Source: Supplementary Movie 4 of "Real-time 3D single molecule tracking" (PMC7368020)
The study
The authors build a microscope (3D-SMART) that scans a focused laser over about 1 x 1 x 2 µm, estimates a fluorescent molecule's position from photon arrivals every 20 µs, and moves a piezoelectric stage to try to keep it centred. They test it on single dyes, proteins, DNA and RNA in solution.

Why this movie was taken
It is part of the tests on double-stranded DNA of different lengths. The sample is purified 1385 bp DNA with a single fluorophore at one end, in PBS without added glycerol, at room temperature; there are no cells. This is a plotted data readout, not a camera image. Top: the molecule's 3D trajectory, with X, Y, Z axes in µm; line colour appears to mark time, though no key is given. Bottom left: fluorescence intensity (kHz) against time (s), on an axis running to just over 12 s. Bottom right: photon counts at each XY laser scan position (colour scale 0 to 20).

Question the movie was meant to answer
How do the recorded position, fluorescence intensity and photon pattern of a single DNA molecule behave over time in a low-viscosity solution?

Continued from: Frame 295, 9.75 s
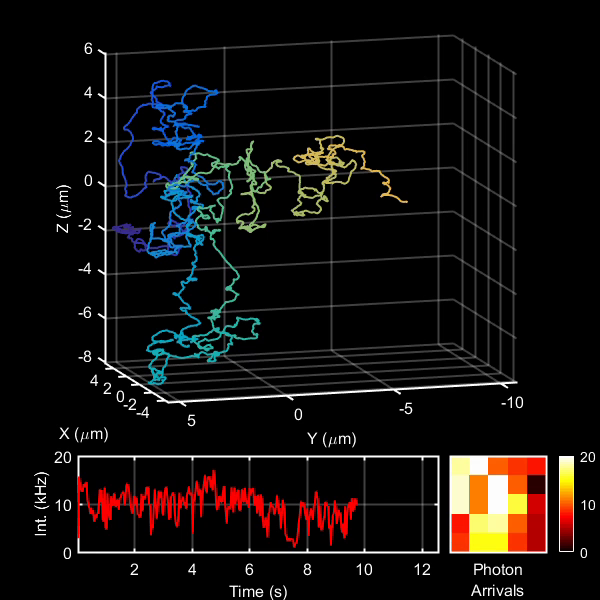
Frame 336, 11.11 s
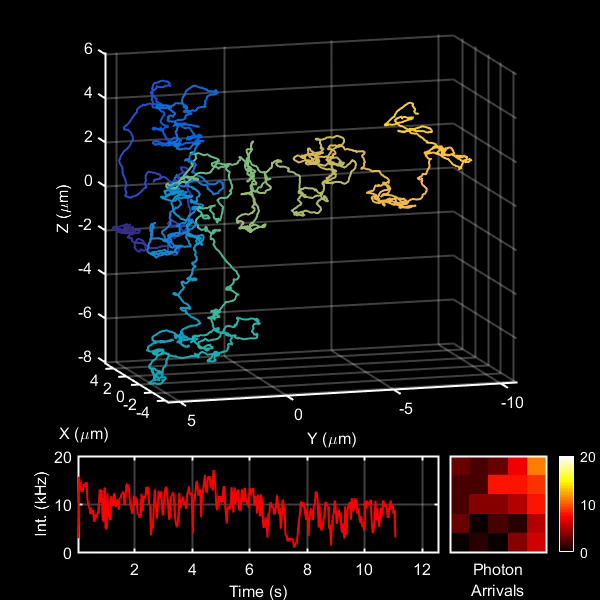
The DNA end continues its reversing wander while the feedback repeatedly strains and recovers, and the dye signal falls sharply at the end. The end hovers near Z = −1 µm until about 10.2 s, climbs roughly 2.3 µm within 0.2 s, pushes toward lower Y, then doubles back toward higher Y while rising to about Z = 3 µm as projected. The net rise of roughly 4 µm compares with 2.9 µm rms at the assumed 3 µm²/s. This return weakens the steady flow I reconsidered at 9.75 s.

After a dip near 10 s, emission regains about 10 kHz, then drops to about 4 kHz midway through the fast climb, with thin photons switching sides, before counts saturate around the scan centre at 10.41 s. Starved or lagging tracking may therefore have shaped part of that climb, which is weak evidence for a higher coefficient. Another fall to about 5 kHz at 10.54 s, with photons crowding one corner, also reverses. Finally emission is about 8 kHz with photons on one side of the scan, and 0.03 s later about 3 kHz with the few remaining counts on the opposite side. That swap suggests the end reversed or the stage overshot, perhaps with blinking; similar falls have been recovered, so loss is not established.

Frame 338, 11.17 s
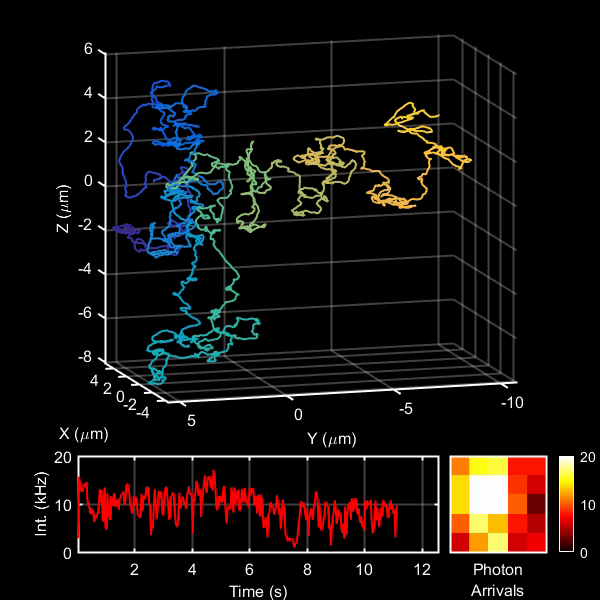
The feedback recovers the labelled DNA end within about 0.03 s, so the fall at 11.11 s was neither bleaching nor final loss. Emission rebounds from about 3 to 9-10 kHz, the usual single-dye level, and counts saturate at and beside the scan centre. The track barely advances over that first step, but the scan is only about 1 µm wide, so recentring an end at its edge needs half a micrometre or less. The quick recovery therefore still fits the sideways offset seen at 11.11 s, although a brief dark state could have deepened the dip.

The end then travels roughly 1.5 µm toward lower Y as projected, near Z = 3 µm, in about 0.03 s, while emission stays near 10 kHz. The assumed 3 µm²/s predicts about 0.45 µm rms per axis, so diffusion alone would rarely produce it. The saturated patch meanwhile crosses from one side of the centre to the other, probably because the stage corrected and slightly overshot; part of that recorded step may be this correction rather than DNA motion.

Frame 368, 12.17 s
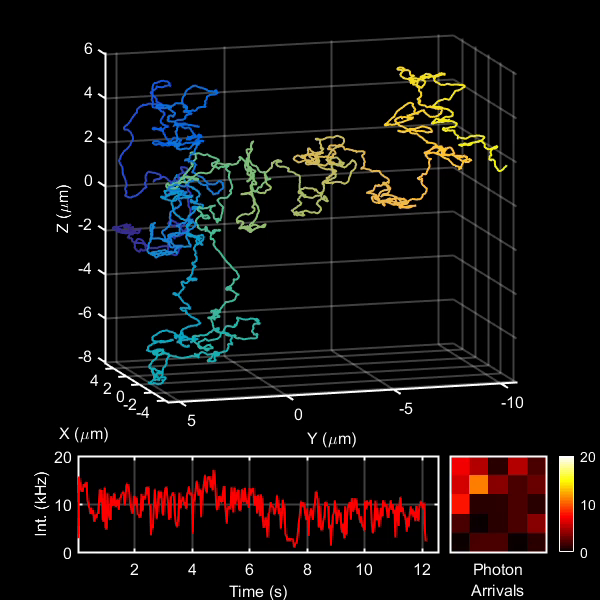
The feedback follows the labelled DNA end through another reversing excursion, then its hold fails again as signal collapses. The end climbs about 2 µm within 0.17 s, jitters near Z = 5 µm until roughly 11.67 s, then descends to about 1 µm while moving to the lowest Y yet reached. Over the whole record, the net Y displacement of very roughly 14 µm compares with 8.5 µm rms at the assumed 3 µm²/s, so slow drift or a higher coefficient remains possible, but chance is not excluded.

The dye dips to about 4 kHz near 11.5 s with photons favouring one side, then recovers as counts saturate off centre, a pattern consistent with lag. Emission is still about 9–10 kHz and fairly central at 12.10 s, yet it falls to 2–3 kHz within 0.07 s. Photons lean to one side midway through that fall, then the few remaining cluster in the opposite corner and the centre is nearly empty, favouring sideways escape over a blink or bleaching alone. Similar falls have reversed, so permanent loss is not established.

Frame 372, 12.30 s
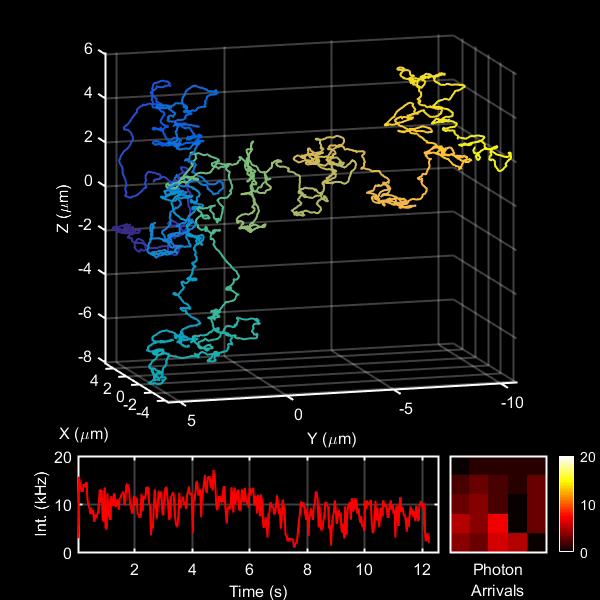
The feedback has probably lost its hold on the DNA end, and the dye has not returned to its usual level. Emission stays at about 2-4 kHz for some 0.13 s, the longest depression since the 7.3-7.7 s gap, whereas most earlier dips rebounded within 0.03-0.07 s.

The few photons shift to the opposite edge, spread through the centre during a weak rise at 12.23 s, crowd the first side again, then thin to a sparse cluster low in the scan. That brief rise suggests the labelled end was still emitting near the scan's edge, or out of focus, so bleaching at 12.17 s is unlikely; blinking or another passing molecule could also produce it. At the assumed 3 µm²/s, the end would wander about 0.9 µm rms per axis in this time, enough to leave the lateral scan.

The track turns back about 1 µm toward higher Y near Z = 1-2 µm, but with so few photons this may be feedback responding to noise rather than DNA motion. By the end, escape, a dark state and very recent bleaching remain indistinguishable.

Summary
A 1385 bp DNA molecule, probably a loose, flexible coil, is moved through PBS by water collisions. Its end-attached dye supplies photons that 3D-SMART uses to steer the stage, so the recorded track combines coil travel, end fluctuations and feedback error. From 0 to 6.6 s, the feedback followed a reversing path from near Z = −2 µm to above 4, then down to about −8 and back. Emission was mostly 7–14 kHz, peaking near 17 at 4.8 s, and dips recovered, as at 4.04 s. Signal then weakened, falling to about 1–3 kHz between 7.3 and 7.7 s, when the molecule was probably lost. An emitting dye was found again by 7.76 s, but its identity is uncertain. Further near-losses at 8.85, 9.38 and 11.11 s recovered. The track meanwhile progressed toward lower Y, reaching about −10 µm. Emission fell again between 12.10 and 12.17 s and stayed at 2–4 kHz to the end at 12.30 s.

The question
Partly answered. Position wandered over many micrometres with frequent reversals, consistent with Brownian motion in a low-viscosity solution (1.62–7.26 s), although one track cannot exclude slow flow. Intensity fluctuated around a single-dye level, with repeated reversible dips rather than one clean bleaching step. Photons often clustered near the scan centre, shifted to an edge as signal fell, and recentred as it recovered (3.42–3.55, 4.04, 7.26–8.26 s), as expected when feedback lags and catches up. Sideways photon offsets followed the recorded Y steps (correlation about 0.8), even in the gap, so some recorded motion is the stage answering photon imbalance. At least one dip, near 2.55 s, lacked edge crowding. Low viscosity probably causes most dips: emission falls below half its median in about 9% of frames here, against 0.2% of sampled frames for the study's free dye in 90% glycerol. Continuous tracking of one molecule for 12 s is not established because of the 7.3–7.7 s gap, and the ending's cause is unresolved (12.30 s).

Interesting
First, after the gap, emission was typically about 8 kHz, against 10–11 before 6.4 s, and the path progressed about 10 µm toward lower Y, roughly twice the rms expected from diffusion. The dimming had begun by 6.7–7.2 s, at about 9 kHz, before the gap, which weakens another DNA as its cause; poorer centring, a changed dye state or slow flow could contribute. Confidence is high for the dimming, low for its cause. Test with a more dilute sample, distinguishable dyes and simultaneous tracer beads.

Second, several steps exceeded the spread expected at my assumed 3 µm²/s. Pooled over the record, displacements give about 3.8 µm²/s sideways and 4.6 vertically (roughly ±0.4 and ±0.6), tracking error included. Linear 6 kbp DNA at 1.6 µm²/s (PMC4205855), scaled by the length exponent of −0.57 (PMC7377397), predicts about 3.7 for 1385 bp. The assumed value was therefore only slightly low, and picking the largest steps exaggerated the mismatch. Confidence is moderate. Test with per-axis displacement statistics across many tracks, DNA lengths and glycerol concentrations.

Third, most brief falls below about 5.5 kHz, around 19 of 23, come with photons well off centre during or just before them, so escape and lag explain more of them than dye dark states do. The few without crowding could be dark states or axial lag, which look similar. Confidence is moderate. Test with immobilised DNA, triplet quenchers and a second, independently tracked dye.

